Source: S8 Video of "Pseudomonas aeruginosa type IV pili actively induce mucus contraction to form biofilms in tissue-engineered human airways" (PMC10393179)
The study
The authors grow primary human bronchial epithelial cells as a tube in a collagen/Matrigel gel ("AirGel"), with air in the lumen, put P. aeruginosa in the lumen, and film bacteria and mucus live to study how biofilms form there and what type IV pili (retractile surface filaments) do.

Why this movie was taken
It compares mucus in three conditions, shown one after another: no bacteria (negative control), wild-type PAO1, and ΔpilH, a hyperpiliated mutant. Green is mucus, stained with fluorescent jacalin, a lectin that binds glycans; orange is bacteria expressing mScarlet. Spinning disk confocal, probably maximum projections of z-stacks. In the ΔpilH part, the left panel is mucus alone and the right panel mucus plus bacteria; the layout of the other parts is not confirmed. Text cards, such as the first frame, introduce conditions. Each time-lapse lasts 30 min, starting 8 h 5 min (control), 6 h 10 min (wild type) or 2 h 30 min (ΔpilH) into the experiment. Frame interval and scale not given.

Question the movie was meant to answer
Does the mucus change over 30 min, and does this differ between the three conditions?

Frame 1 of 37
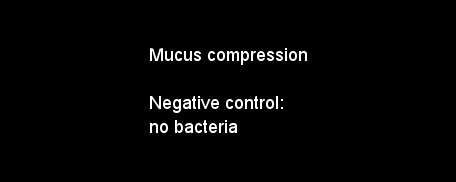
Human bronchial epithelium lines the AirGel lumen and keeps a mucus layer between itself and the air. In mature airway epithelium generally, goblet cells secrete gel-forming mucins, long glycosylated polymers that swell into a hydrated, viscoelastic network, while ciliated cells move that gel along and trap and clear microbes with it. Jacalin binds mucin-type O-glycans, so its signal reports where glycan-rich mucus lies and how densely it is packed. Because a mucin gel is mostly water, a force pulling its strands together could squeeze fluid out and compact it.

P. aeruginosa could supply such a force: its type IV pili extend, attach and retract, and many cells pulling on one network might contract it. Comparing wild type with hyperpiliated ΔpilH probes that idea, although secreted enzymes, ciliary flow or dehydration could also reshape mucus. The three recordings also start at different times, which limits a direct comparison of rates.

No tissue or mucus is visible yet; the card announces the bacteria-free control and names the proposed process, mucus compression. This control, filmed from 8 h 5 min, will show how much the epithelium, its cilia and its fluid balance rearrange mucus without bacteria.

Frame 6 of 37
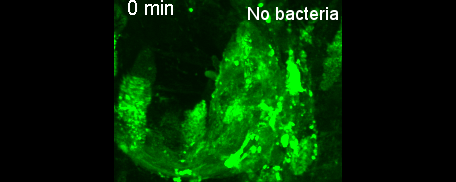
Without bacteria, the epithelium already carries unevenly distributed mucus, so dense patches alone cannot be taken as a sign of bacterial compression. At 0 min, jacalin marks a broad, faintly fibrous sheet with a fairly sharp edge, several separate granular patches, and much brighter strands and rounded clumps within or on the sheet. Areas with little signal lie between them, so my earlier picture of a continuous layer was too simple, at least for jacalin-binding mucus.

The strands and clumps are probably concentrated mucin, perhaps secreted locally by goblet cells and then drawn out by cilia or fluid flow. Some rounded spots could instead be mucin still inside goblet cells, or glycans on cell surfaces, which jacalin can also bind. The brightest clumps look saturated, so further compaction there would show better as shrinkage than as brightening.

This is the control's starting point and shows no change over time yet. If the epithelium alone reshapes mucus, the sheet's edge and the spacing between clumps should shift.

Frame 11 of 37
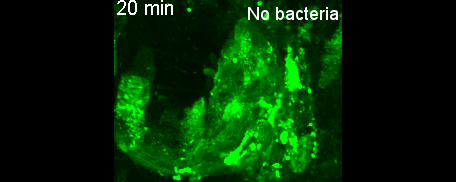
Without bacteria, the mucus holds its shape for 20 min. The sheet keeps its edge and faint fibres, and the forked strand, the long strand below it and the neighbouring clumps keep their outlines and spacing. The slight displacement is shared by the whole field, so it reflects drift of the sample or stage rather than contraction, which would draw structures toward one another.

The gel is therefore close to mechanical balance on this timescale, with no visible net swelling, drying or compaction. Coordinated cilia in mature airways can move free mucus by millimetres per minute, so this mucus is probably anchored to the epithelium, or ciliary transport here is weak. If cilia or flow drew out the strands, as I suggested, they did so earlier. Spots of mucin still inside goblet cells would also stay put, so stillness cannot separate stored from secreted mucin. Any faster movement that reversed between the 4-min samples would be missed.

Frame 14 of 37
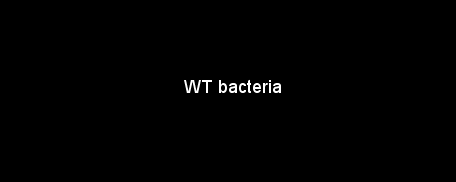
Mucus in the bacteria-free airway keeps its shape through the last control image at 28 min: the forked strand, the long strand below it and the nearby clumps hold their outlines and spacing. The field drifts together by about 2 µm, and the area of the surface changes by only about 1%. Over about half an hour, then, secretion, ciliary beating and water balance cause no visible remodelling here.

The same sheet, side stalk and forked clump can be recognised in a wider ΔpilH recording from this study at 95 min, where some patches are more gathered and rods lie on them. The control was therefore probably filmed in that airway before bacteria were added, and its 8 h 5 min may be counted from another start. It is still a single field.

The card now introduces wild-type PAO1, with no bacteria or mucus visible yet. In other work, retracting type IV pili can exert more than 100 pN (PMC4264779), so many cells bound to one gel could plausibly strain it. Pilus-driven contraction should draw mucus strands together into smaller, denser masses; enzymatic digestion would more likely thin or fragment them, while ciliary transport would carry them along without necessarily shrinking them.

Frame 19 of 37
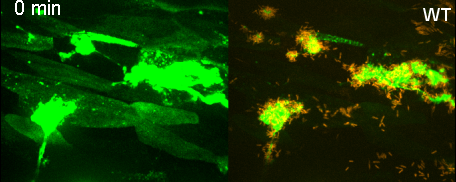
By 6 h 10 min, wild-type P. aeruginosa has colonised the mucus in dense communities: rods crowd over and around the large jacalin-bright masses, while the epithelium between them carries mostly scattered single cells and small groups. The bacteria could have bound mucus and multiplied there, gathered by twitching, or pulled mucus in around themselves; one time point cannot tell these apart.

A thin, nearly straight mucus thread runs from the upper clump toward the largest mass, and the lower clump trails a tapering strand partly lined with bacteria. Such threads could be under tension and would let retracting pili, or the gel's own elasticity, draw masses together, but the control also had strands and clumps.

Faint jacalin signal also fills elongated shapes with cell-like outlines, probably glycans on epithelial surfaces, so part of the control's "sheet" may have been cell surface rather than mucus gel. Contraction must now show as shrinking masses or shortening threads relative to these cells.

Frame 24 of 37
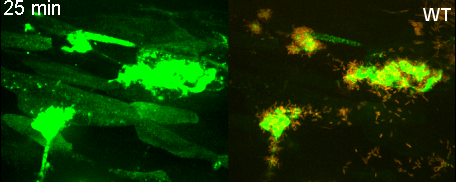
Wild-type mucus is contracting: the gel moves inward over epithelial cells that shift by only about 1 µm, unlike the control, which kept its shape. The thick strand trailing from the largest mass first reaches just beyond the field. It bends upward by 10 min, its rounded end is in view by 15 min, and it is then pulled in and folded against the mass, which loses nearly a fifth of its projected area by 25 min. The upper clump gathers in its side lobe and the bacterial cluster beside it, and two small rod-covered aggregates nearby close from about 15 to 9 µm apart.

These movements at several sites fit bacteria pulling on mucus with retracting pili better than drift or one ciliary current. The strand stays thick as it shortens, which argues against digestion alone. A wider recording of this site shows the strand's end already free and lined with rods at the start, so loss of an outside anchor during filming does not explain its recoil.

The lower clump slides about 3 µm toward its tapering strand, against no shared drift, and shrinks slightly, so it too is under a net pull. Pili are not visible, so their role remains inferred.

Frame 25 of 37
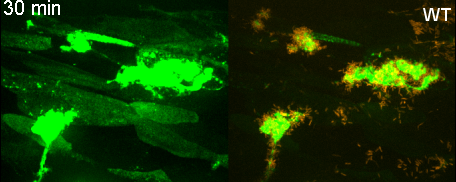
Wild-type mucus is still being remodelled at the last time point, and not every part is slowing. Over a nearly stationary epithelium, the lower clump makes its largest step so far, about 2 µm in 5 min toward its tapering strand. The bacteria-rich knot on that strand slides the same way, so the two barely close up. The clump is therefore probably being pulled along a tether that continues beyond the field.

The two small rod-covered aggregates beside the upper clump come into contact, their centres now about 7 µm apart. Rods reach from each toward the other, so pili linking cells, or pili pulling on shared mucus, could bring them together.

The largest mass contracts more gently than when its strand was drawn in. Its outer end pulls back by almost 2 µm and a cleft widens, while a thin beaded loop stays roughly in place. This fits cohesive gel withdrawing from a few attached fibres, although local digestion could also open gaps. The compacted gel may resist further pulling here, while looser tethers still yield. The upper clump and its strand hold nearly steady, and rods still crowd every mass, so bacteria have not visibly left.

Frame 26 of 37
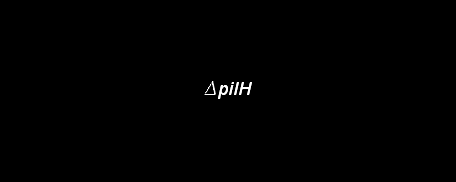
The third condition tests whether more pili make *P. aeruginosa* contract mucus more strongly; the card shows no bacteria or mucus, so it adds no result yet. In other work, PilH is a response regulator of the Chp system that counteracts PilG. Losing it raises cAMP and surface piliation and leaves twitching cells less able to reverse direction. The PilT retraction motor is still encoded, so the extra pili should be able to pull, unlike those of a retraction-deficient mutant.

If pilus traction drives compaction, ΔpilH should gather mucus faster or further than wild type, perhaps already at 2 h 30 min, when there has been less time for growth and enzyme accumulation. Such a result would strengthen the pilus explanation without proving it: high cAMP also activates Vfr-dependent virulence genes, including secreted proteases, and altered twitching could change where bacteria bind. Cohesive inward movement would favour pulling, while fragmentation or fading would favour digestion.

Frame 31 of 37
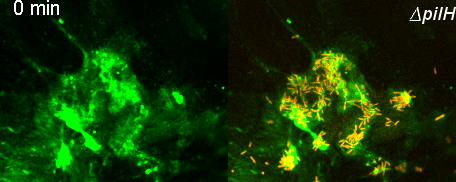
By 2 h 30 min, ΔpilH cells have already gathered on the mucus: rods crowd the branching jacalin-bright network and its satellite clumps, while the surrounding epithelium carries only scattered cells. Around the small isolated clump, rods form a rosette with many ends pointing inward. That would suit attachment by polar pili, and hyperpiliated cells may also stick to one another.

The mucus is still open, with bacteria-lined gel partly surrounding a weakly stained gap, but it looks as if it is under tension. Two dense lobes are joined by a narrow neck, a strand links the lower clump to the main mass, and the mass's edge bows inward between two long outgoing threads. The neck is largely free of rods, so any pull on it would come from bacteria on the lobes or from the gel's own elasticity.

This is not a resting state. A wider recording of the same site shows this mass and its surroundings already drawing together from 95 min, when the two lobes still formed one thick bar. The tense look is therefore probably the result of earlier pulling. If ΔpilH keeps contracting mucus, the gap should close and the lobes and satellites should draw together.

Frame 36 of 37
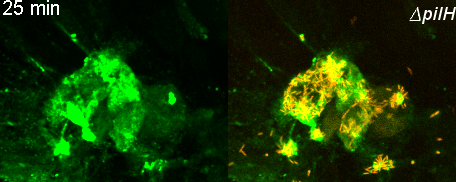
ΔpilH mucus contracts too: the branching gel draws into a rounder, denser mass whose inward-bowed margin now bulges outward. The two lower lobes close steadily, from about 20 to 15 µm between centres, and their neck is nearly gone by 15–20 min. The clump below moves up with the mass, its strand shortening mainly in the first 15 min, and a bead on one outgoing thread travels about 10 µm inward. Nearby granules and rods gather into a tight aggregate.

The contraction reaches beyond the dense gel. Faint granules and streaks on the surrounding surface also converge on the mass, shrinking the tracked area by about 10–12%, where the control changed by about 1%. The side clump, linked to the mass by a stream of rods, approaches by about 4 µm together with the surface around it, while a cell farther away keeps its distance.

This local, inward movement of cohesive material fits pulling by retracting pili better than digestion or flow. Contraction of the epithelium itself could add to it, because the streaks may lie on cells or on a thin mucus film. Rods on the mass become more crowded, through compaction and probably recruitment or division. The central gap stays open, occupied by rounded, weakly stained bodies, possibly epithelial cells that obstruct closure.

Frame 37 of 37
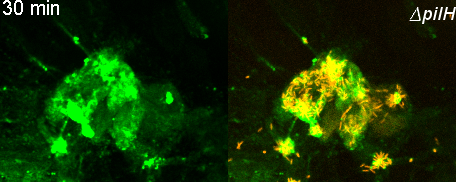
ΔpilH mucus is still contracting at 30 min, with no clear slowing. In the last 5 min the two lower lobes close by another 1 µm, the bead on the outgoing thread travels about 2 µm farther toward the mass, and the side clump comes about 1 µm nearer; each step is at least as large as the one before or close to the average so far. The surrounding surface keeps converging on the mass as well, so these are not movements of a drifting field.

The pull is uneven. The lower clump no longer nears the mass, although it had been drawn up earlier, and its strand does not shorten. The detached aggregate tightens a little further, with rods radiating from its mucus core. The central gap persists, held open by the weakly stained bodies within it or by the gel's stiffness.

Because contraction continues while rods still crowd the mass, the bacteria have not yet reached a balance between their pull and the resistance of the gel. Overall, mucus holds its shape without bacteria and contracts with either strain. ΔpilH does so earlier in the experiment, as pilus-driven pulling predicts. Proof would need retraction mutants, and matched start times to compare rates.

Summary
Airway epithelium lies under a patchy, mucin-rich gel that jacalin marks, along with some cell surfaces. *P. aeruginosa* collects on this gel and probably strains it by extending type IV pili, attaching them and retracting them. Because the strands form a connected network, local pulls can travel through it, drawing in tethers and compacting the masses, presumably as water is squeezed out.

Without bacteria, sheet, strands and clumps kept their shape for 28 min, with about 1% change in area and a small shared drift. With wild type (from 6 h 10 min), a long strand bent by 10 min and was folded against the largest mass by 25 min; that mass lost about a fifth of its projected area. The lower clump slid about 5 µm along its strand, fastest at the end, and two small aggregates touched by 30 min, over nearly stationary epithelium. With ΔpilH (from 2 h 30 min), an open, branching gel became rounder and denser. Its lower lobes closed from about 20 to 13–14 µm, and the surface around it converged by about 13–15% in area, without slowing by 30 min. Pili, force and water loss were not visible.

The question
Yes. Mucus changes over 30 min with either strain but not visibly without bacteria. The movie answers this clearly for these fields and only partly as a general comparison. Frames 6, 11 and 14 (with the last control image just before it) cover the stable control; frames 19, 24 and 25 show wild-type contraction; frames 31, 36 and 37 show ΔpilH contraction. The control field can be recognised in a wider ΔpilH recording of the study, so it probably shows that same airway before infection. There, the same sheet later converged by about 3% between 95 and 125 min and 11% between 150 and 180 min, which makes the control a strong one for ΔpilH. ΔpilH remodels mucus earlier in the experiment and was already contracting before this clip began. A faster or stronger effect than wild type is not established, because mucus geometry, bacterial numbers and start times differ. Pilus retraction remains inferred here. In the study's recording of a pilus-less strain, bacteria stay on moving mucus without gathering it into dense masses, which supports a need for pili; retraction mutants are not shown.

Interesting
1. Around the ΔpilH mass, faint granules and streaks on the surface also move inward, while wild type pulled mucus over nearly still cells. The mass may drag a thin mucus film, or the epithelium itself may be deformed or contracting. High confidence in the movement, low in its cause; test with membrane dyes, side-view z-stacks and an inhibitor of epithelial myosin. The rounded, weakly stained bodies in the mass are already present at 95 min in the wider recording, so they are not newly extruded cells.

2. Some contracting parts carry few rods: the ΔpilH neck shortens although it is largely bare. Pulling on the lobes, or elastic recoil, may be transmitted along mucin strands. Moderate confidence in the movement, low in its cause; test by laser-cutting strands and tracking embedded beads, with and without retraction mutants.

3. Rods radiate from small mucus cores in both strains, including the two wild-type aggregates that come together. Polar pili may anchor one end to mucus, or pili may bind cells together and help aggregates fuse. Moderate confidence in the arrangement; test by labelling pili and comparing wild type, pilus-less and retraction-deficient strains at matched times and densities.

